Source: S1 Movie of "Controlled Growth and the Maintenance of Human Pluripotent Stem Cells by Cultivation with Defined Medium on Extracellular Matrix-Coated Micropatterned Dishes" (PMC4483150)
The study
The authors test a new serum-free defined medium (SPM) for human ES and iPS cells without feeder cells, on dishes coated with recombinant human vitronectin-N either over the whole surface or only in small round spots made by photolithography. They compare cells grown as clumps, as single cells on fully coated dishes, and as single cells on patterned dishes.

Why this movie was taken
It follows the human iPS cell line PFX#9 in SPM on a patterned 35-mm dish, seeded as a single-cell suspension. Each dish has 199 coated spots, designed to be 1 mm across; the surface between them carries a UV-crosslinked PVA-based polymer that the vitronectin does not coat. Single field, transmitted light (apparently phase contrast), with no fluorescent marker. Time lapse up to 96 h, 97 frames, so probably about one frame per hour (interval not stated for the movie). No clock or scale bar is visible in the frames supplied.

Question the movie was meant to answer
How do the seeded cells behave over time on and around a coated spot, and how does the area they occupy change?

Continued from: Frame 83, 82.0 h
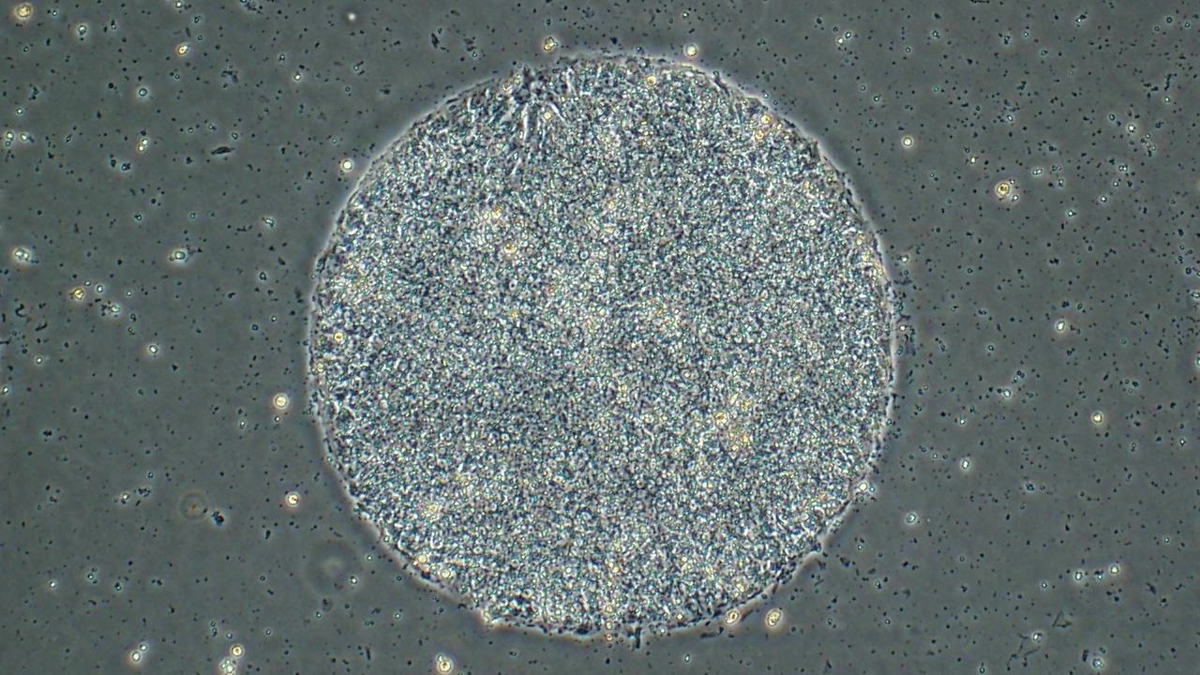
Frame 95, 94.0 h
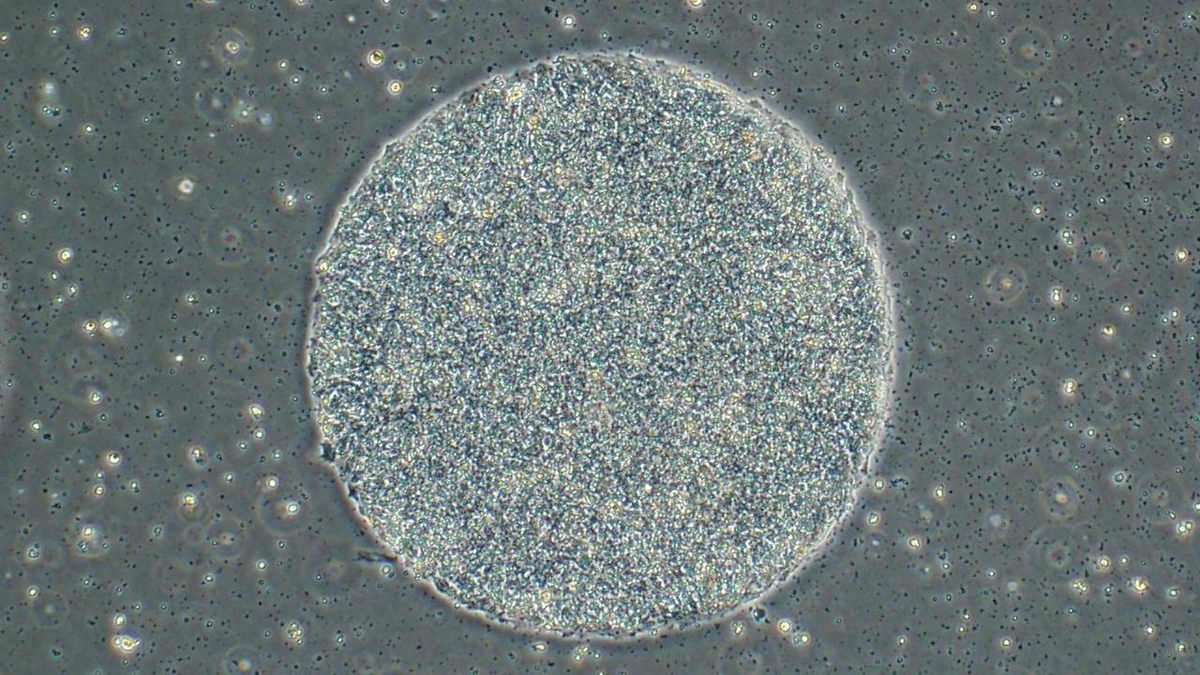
The iPS cells have reached a dense, nearly uniform state, and the spot's area no longer reports their growth. The streaked cells at the former upper notch fade after 88 h and are hard to distinguish by 92-94 h, while bright-bordered cells that show up along one lateral margin at 86 h also blend in. The last loosely packed edge cells have therefore probably been compacted by their neighbours, so the marginal elongation I linked to contractile actin bundles was at least partly transient.

The phase halo widens along the upper and one lateral rim from about 88 h. This suggests a thicker, steeper edge, as expected if continued proliferation makes cells taller or stacks them, though a focus shift could contribute.

Loose cells lie still on the polymer until 88 h, then are stirred up at 89-90 h, when bright clusters on the disc also begin to disperse; they thin at 92 h and rise again at 93 h, some still suspended above the surface. Shedding from a crowded sheet may supply some of them, but a switch from complete rest to hourly reshuffling points to disturbance of the dish. None visibly spreads on the polymer, and the boundary holds.

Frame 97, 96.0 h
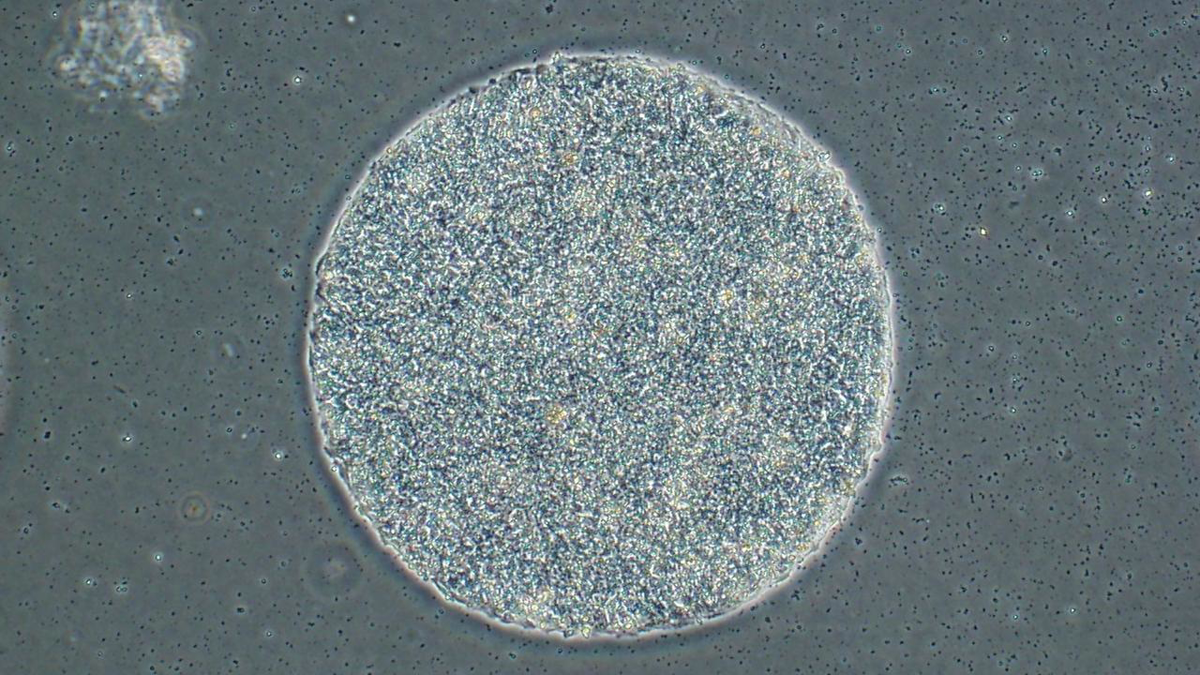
The iPS sheet ends the movie dense, cohesive and confined. Its packing and outline hardly change from 94 to 96 h, so the integrin-vitronectin attachment and cell-cell junctions still hold a crowded sheet in place.

The loose population behaves in the opposite way. Rounded cells increase on the polymer at 95 h, and a few clusters sit on the rim, but almost all are gone by 96 h. Loss within an hour, with the sheet intact, means they were never firmly anchored. The same clearance came at 24, 48 and 72 h, so this is probably the daily medium change, whereas small dark fragments remain on the polymer.

A large, defocused aggregate also appears off the spot at 96 h. It probably drifted in, either as clumped shed cells or as sheet torn from another spot, since this disc shows no matching gap.

Overall, the cells filled the adhesive spot from about 30% at 3 h to 99% at 46 h, by spreading, division and the capture of loose cells, and then mainly raised their density, probably by proliferating. Transmitted light cannot show whether they remain pluripotent.

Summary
Human iPS cells, scattered singly across the field at 0 h, are sorted by adhesion. Cells on the vitronectin spot began to flatten by 1 h, probably through integrins, while cells on the polymer stayed round. Attached cells clustered unevenly along the rim by 4 h, then slowly spread, protruded and joined into patches, probably through E-cadherin junctions; several interior cells became equal-lobed doublets between 10 and 16 h, best read as divisions. From 17 h loose clumps landed on these patches and flattened into them, and filling sped up. A gapped network at 26 h became an almost confluent disc by 37 h and closed by about 46 h, although holes and rim notches opened and resealed, perhaps because the sheet was under tension.

With little adhesive surface left, further growth changed the sheet's packing. Bright-bordered polygonal cells became a finely packed sheet, most quickly at 48-51 h and then gradually until about 78 h. Proliferation, with cells narrowing or stacking, best explains this, but I could follow neither divisions nor depth inside the sheet. Loose cells never colonised the polymer. They lay still for many hours, were stirred up at 17, 42, 65 and 89 h, and nearly vanished at 24, 48, 72 and 96 h, which fits daily handling and medium changes rather than cell behaviour.

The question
The cells attach, spread and merge only on the coated spot. Those outside stay rounded and are swept away, unless they land on the spot or on attached cells. Occupied area rises slowly from about 30% of the spot at 3 h to 40% at 16 h, then to 63% at 24 h, most steeply to 84% at 29 h, and to 95% at 37 h and 99% at 46 h. These values shift by several per cent with the threshold used. After 46 h the rim moves out by only a few per cent of its radius, some of it halo, while packing tightens. The movie answers this clearly for this spot. It only partly explains the cause: confinement fits selective adhesion, but there is no uniformly coated control here, and one field cannot show how consistent the 199 spots are.

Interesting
First, loose cells helped to fill the spot. Clumps that settled at 17-20 h on attached patches flattened into them within an hour or two, while those on polymer did not. I am confident that some joined, but not how much of the later growth they explain. Labelling a small fraction of cells before seeding, and washing loose cells away at 16 h in a parallel dish, would separate recruitment from spreading and division.

Second, rim bays and internal holes opened within an hour and resealed, at 39-54 h and again at 63-68 h, and the upper notch lasted longer. Contractile tension may have outpaced adhesion locally; cell death or flow at the 48 h medium change could also open them. I am confident they occurred, but not of the cause. Myosin inhibition, laser cuts, a death reporter and logged feeding times would separate these.

Third, marginal cells looked elongated at 82 h, then blended in as the edge halo widened from 88 h. The edge may pass from a stretched to a thickened state, which could matter because position influences fate in other micropatterned pluripotent colonies [PMC7728446]. The changes are visible but thickening is uncertain. Confocal height maps with actin, YAP and OCT4 staining by radius would test it.

